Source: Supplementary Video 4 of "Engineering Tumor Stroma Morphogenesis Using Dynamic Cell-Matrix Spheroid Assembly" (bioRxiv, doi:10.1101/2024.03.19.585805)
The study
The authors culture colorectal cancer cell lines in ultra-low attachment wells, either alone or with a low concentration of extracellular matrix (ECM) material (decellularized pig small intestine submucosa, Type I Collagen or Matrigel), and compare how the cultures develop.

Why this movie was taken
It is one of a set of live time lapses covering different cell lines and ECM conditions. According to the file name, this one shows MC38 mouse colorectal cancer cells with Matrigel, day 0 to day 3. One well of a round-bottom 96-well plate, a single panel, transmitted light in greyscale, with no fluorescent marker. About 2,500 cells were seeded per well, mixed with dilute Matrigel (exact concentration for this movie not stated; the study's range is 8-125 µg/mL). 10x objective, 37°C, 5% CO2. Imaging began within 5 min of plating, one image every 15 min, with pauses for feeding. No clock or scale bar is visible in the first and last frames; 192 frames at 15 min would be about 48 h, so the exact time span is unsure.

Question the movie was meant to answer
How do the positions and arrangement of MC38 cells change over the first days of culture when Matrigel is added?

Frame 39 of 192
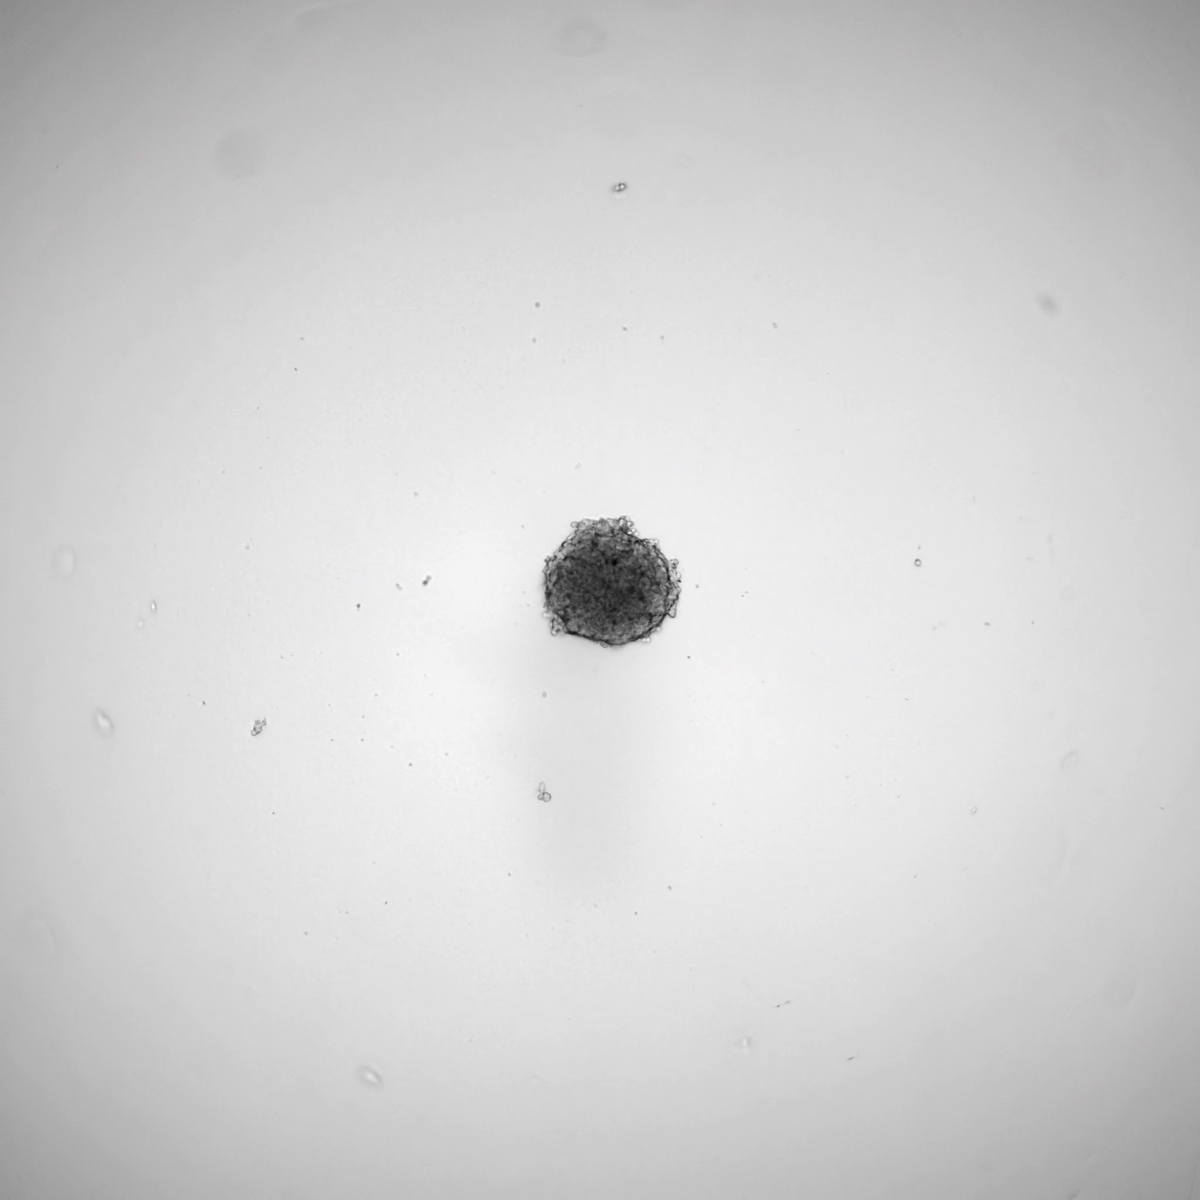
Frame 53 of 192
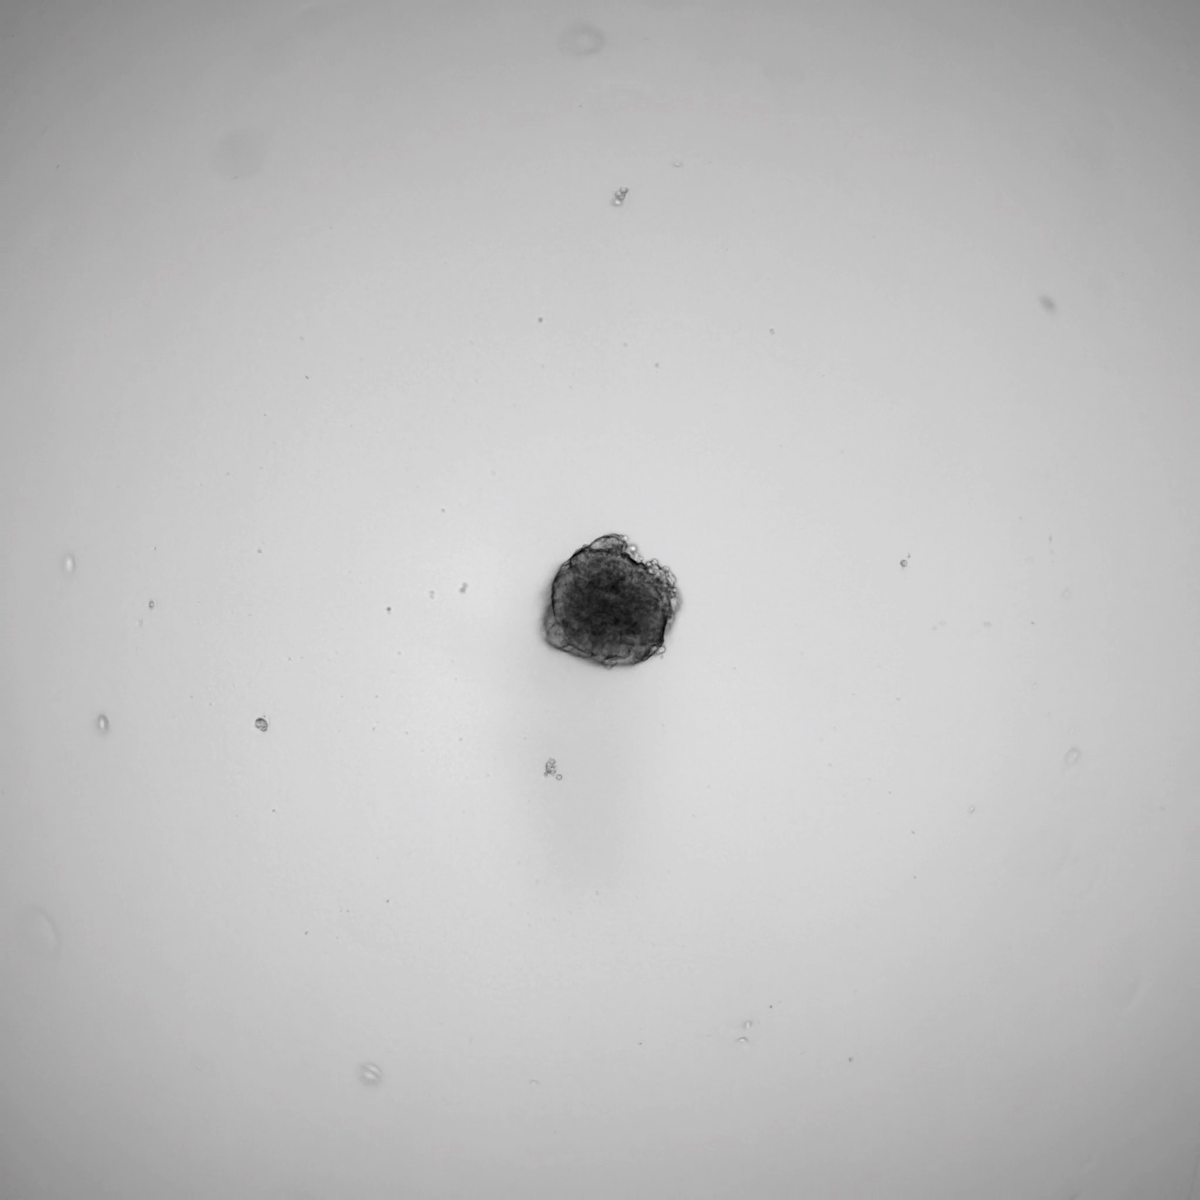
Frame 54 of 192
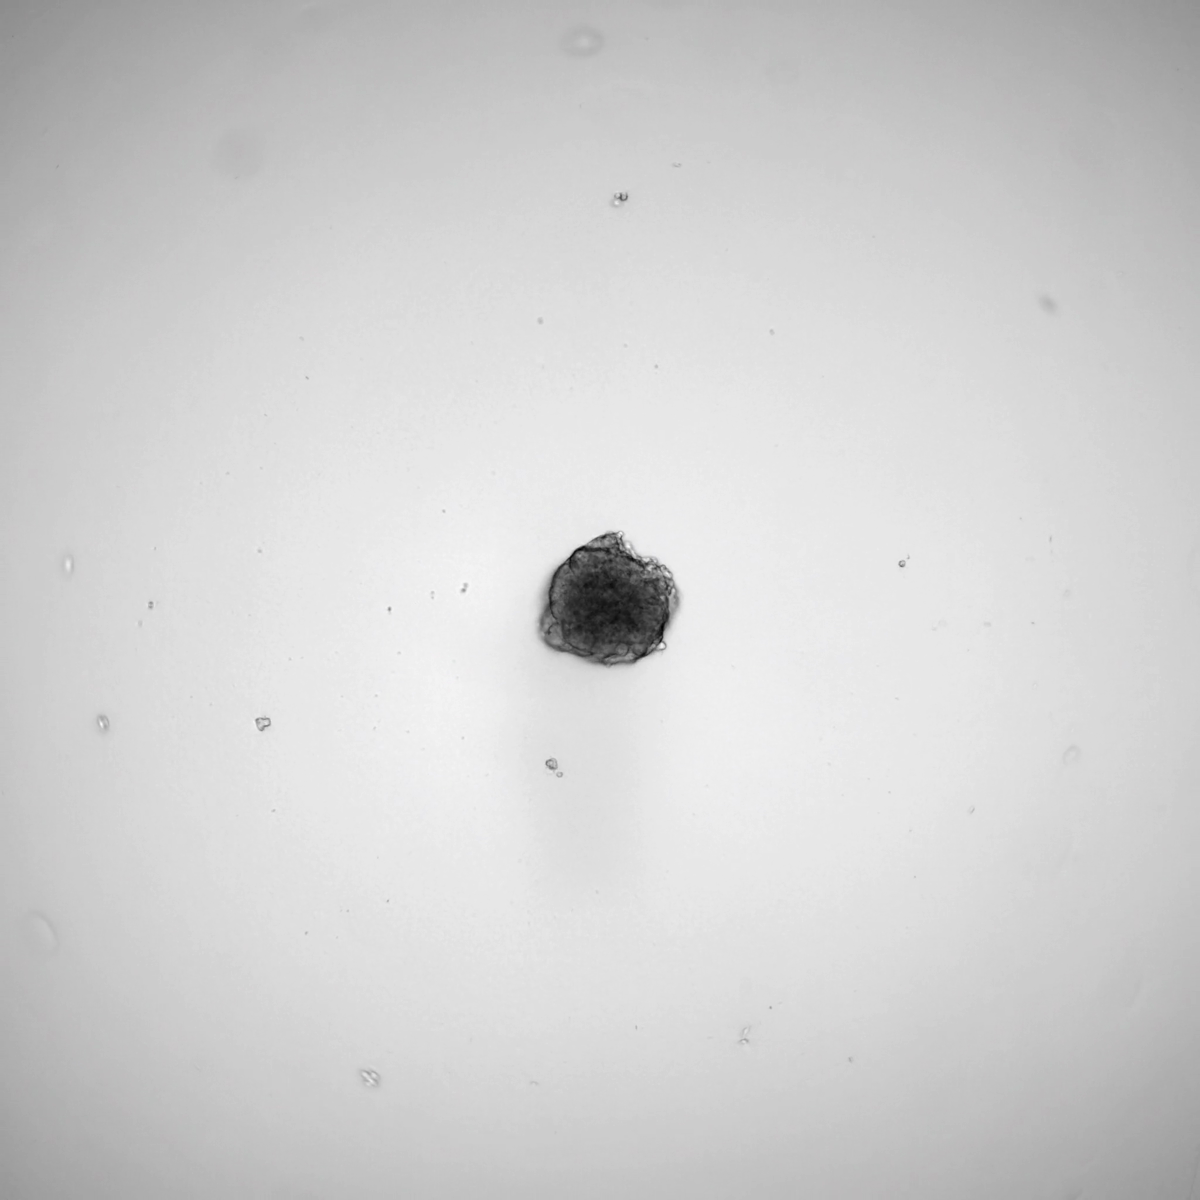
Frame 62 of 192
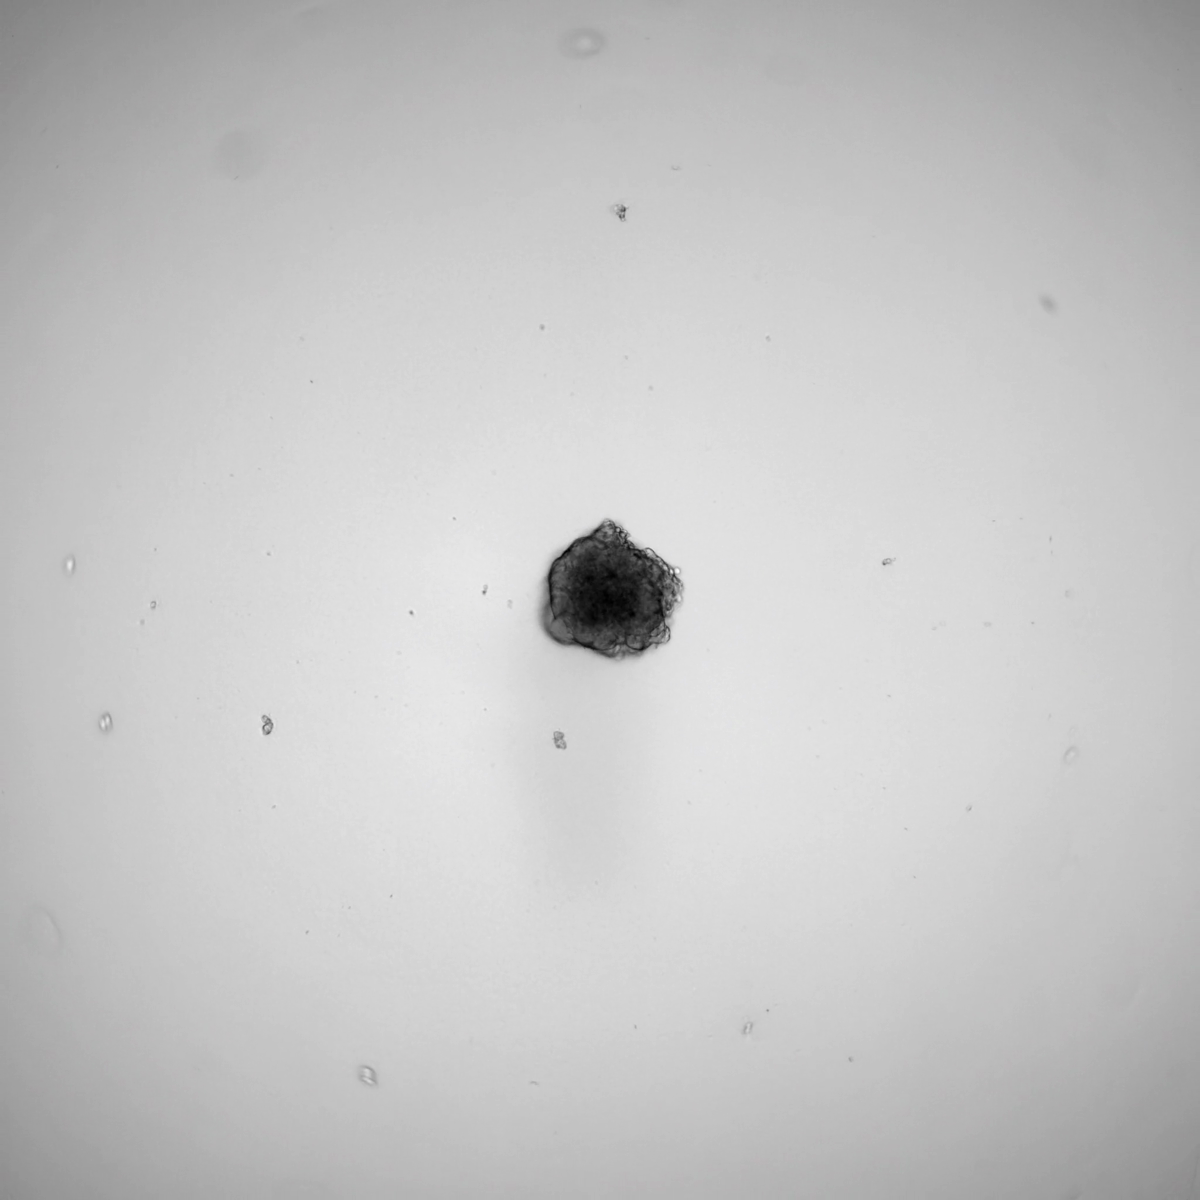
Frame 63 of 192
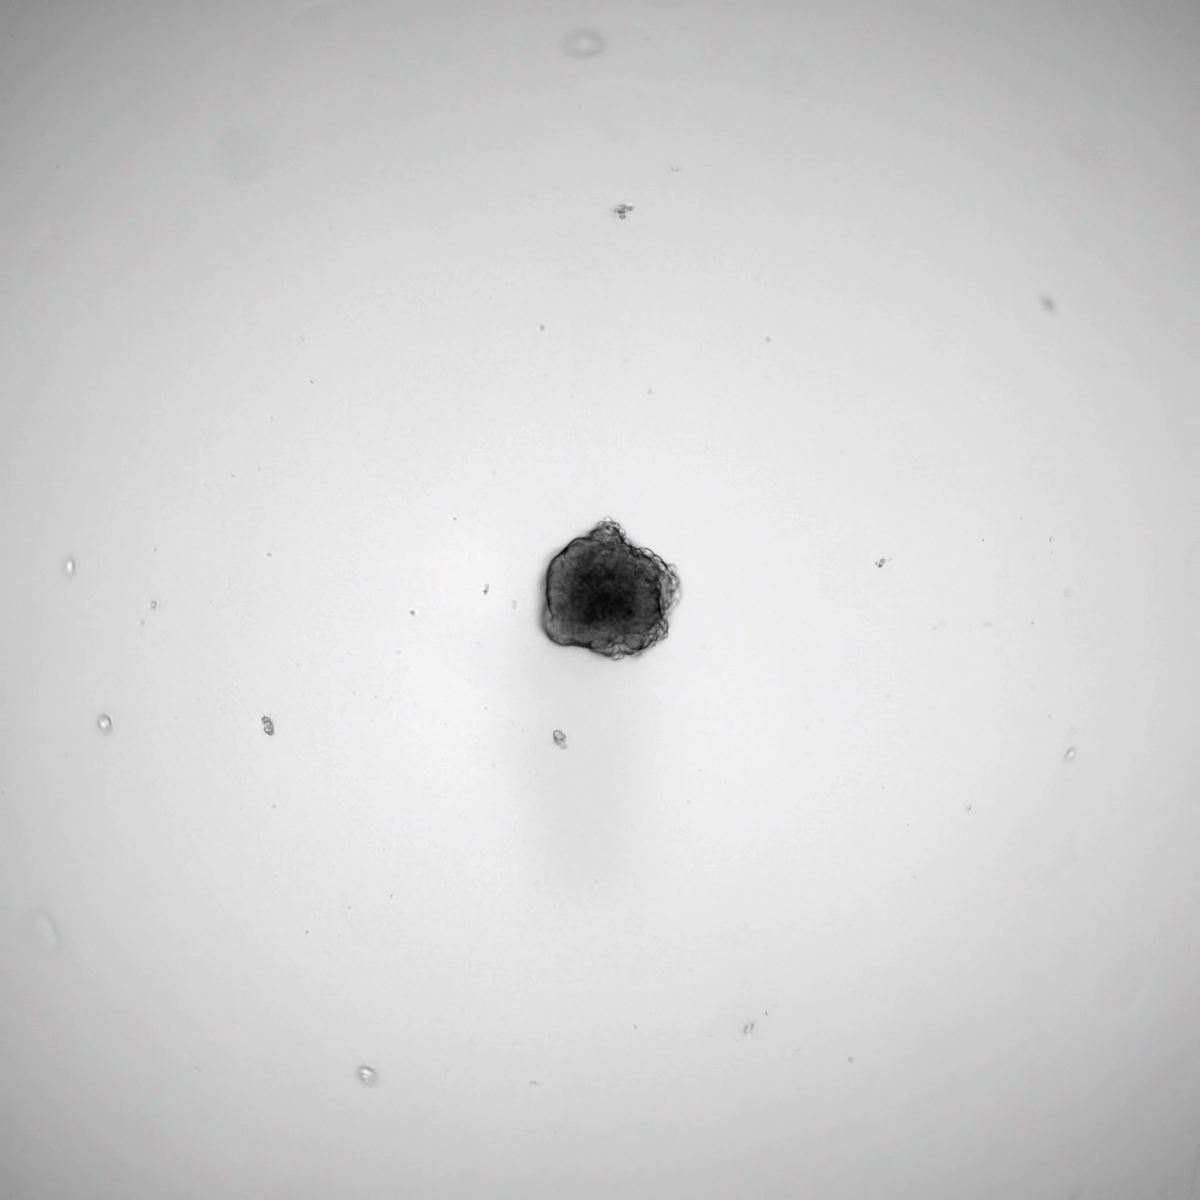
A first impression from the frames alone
Inward speed rises nearer the spheroid, and sub-cellular specks move in as well as cell groups. Seen, by eye on sampled frames: the satellite above creeps slowly before about frame 60 and closes several times faster in the last stretch before contact (about frames 148-170). The group from the right also speeds up between about frames 66 and 104. Specks smaller than a cell, closer to the spheroid, move in clearly during frames 28-66 while the farther left-hand cell group hardly moves. Known: on a concave wall the downhill pull weakens toward the bottom, and debris does not crawl. Inference: the notes' explanation of passive sliding is incomplete. A converging field fits better, either slow flow or an invisible thin Matrigel film reeled in by the contractile spheroid, with displacement strongest near the source. Against it: the left-hand group slows as it gets close (after about frame 131), so the field is not simple.

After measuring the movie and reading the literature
Tumour ball may reel in its surroundings
In one dilute-Matrigel well, specks and cell groups around a tumour ball first sit still and are then drawn smoothly inward, the nearest first, as if an unseen film were being reeled in; in one well without added matrix, the few specks close to the ball did not move in.

The first reader saw cell groups and tiny specks closing on an MC38 spheroid in dilute Matrigel, faster when nearer. Tracking confirms it for the field as a whole: 99 of 145 tracks go inward, 7 outward and 39 stay fixed, so image drift is excluded. Nearer objects are faster in 6 of 6 time windows. For single objects it is less tidy: of 8 followed, 3 accelerate throughout, 2 level off and 3 slow late, when the whole field slows.

Time is the more telling feature. At first only material within about 190 px moves, while objects at 400-500 px lie still for some 30 frames. The moving zone then widens to 610 px by frames 105-120. Sub-cellular specks, which cannot crawl, follow the same field. When the spheroid shifts sideways, neighbours follow: about 30% as far when close, 12% at 350-500 px, nothing significant beyond.

The tests that would settle the cause, a matrix label, blebbistatin and cell-free wells, are not in these movies. The available control is thin: without matrix, 8 specks at 100-180 px moved 0.02 px per frame against 3.73 for 9 specks here, and farther out the control has 3 specks or none. MC38 with collagen shows no convergence, nor does MC38 with SIS (rough). The CT26 and HT-29 Matrigel wells converge, but their near-faster profile fails later.

Some measurements go against me. Before frame 100, large bodies were 1.3-1.9 times faster than small ones at matched distance and time, which sliding or active movement would also give; afterwards this vanished. Late in the movie the nearest bin is no longer the fastest. Without matrix, a satellite also moved in and upper groups left their place. Collagen transmitted no visible pull.

I still favour a thin, unseen Matrigel-based film hauled in by the spheroid (about 68%), over slow flow or drag (15%) and sliding (7%). The motion field is seen; the film and its contraction are inferred.

The paper proposes an 'extratumoral ECM mesh' guiding assembly, but says MC38 with Matrigel resembles cells alone; Fig. 3b omits Matrigel. The phenomenon is known in formed gels: CT26 spheroids in collagen make a radially decaying, expanding flow that peaks and slows, and glioblastoma spheroids draw collagen inward. What is left as new is such a field in one dilute-Matrigel MC38 well, with large transport that brings in its neighbours.

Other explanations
(1) Passive sliding down the concave wall, about 0.07 as main cause. For: large bodies faster in 6 of 6 matched cells in frames 15-100, and in cells alone one satellite drifts in from (636,509) to (620,545) over frames 22-56 and upper groups leave their place by about frame 32, so groups can come in without matrix. Against: speed falls, not rises, with distance; objects at r 400-500 lie still for about 30 frames; later small bodies are as fast. Distance to the bottom and to the spheroid are almost the same here and could not be separated, except partly by the sideways coupling.
(2) Slow fluid flow or hydrodynamic drag, about 0.15. Moves specks and groups alike and could also give sideways coupling. Against: no motion of near specks in cells alone (8 tracks); different particle height could hide it.
(3) Crawling of cell groups, about 0.05 as main cause: specks move too.
(4) Stage drift, zoom, splice or focus, about 0.01: 39 static tracks, opposite sides move oppositely; breaks near frames 99-101 and 134-136 make no large jump.
(5) Debris stuck to the wall only in the control, a caveat on the control and not an alternative cause: untested.

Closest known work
Nearest, PMC4896628 (opened by keyword): CT26 spheroids in polymerised collagen I; contractile flow towards the spheroid checked with beads, declining radially, contracting area expanding, peak near 30 h, then slowing. Same: radial decay, spreading zone, rise and fall. Differs: a formed gel, about 14 um accumulated displacement, no capture of satellites reported in the passages read. Left as new: the same kind of field in a dilute-Matrigel low-attachment well, carrying debris and groups 200-300 px.
PMC11069407 (opened by keyword): glioblastoma spheroids in 1 mg/ml collagen, matrix drawn inward even as the spheroid expands; poroelastic. Differs: a formed gel, no satellites in the passages read.
Abstracts only: PMC9424768 and PMC11118126 (mechanical communication of muscle cells on Matrigel/collagen); PMC3382645 (smooth muscle cells 'hauling up' collagen, displacements to 300 um).
PMC11188064 is the source preprint.

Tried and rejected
Lack of Brownian jitter as proof of embedding: rejected, since control specks are equally steady (second-difference jitter 1.17 against 1.64 px at r 100-180; 0.65 against 0.63 at 180-250), and linking favours smooth tracks. Speck re-finding rates are confounded by detection. Size independence as a clean argument: withdrawn, because the overall zero correlation hides an early advantage of large bodies. The first tracking run returned nothing and was rewritten. The follower of the second left speck jumped to a central object after about frame 90 and those values were dropped; the upper-satellite trace ended at frame 156, before contact. SIS and HT-29 radial profiles used a fixed centre and are rough.

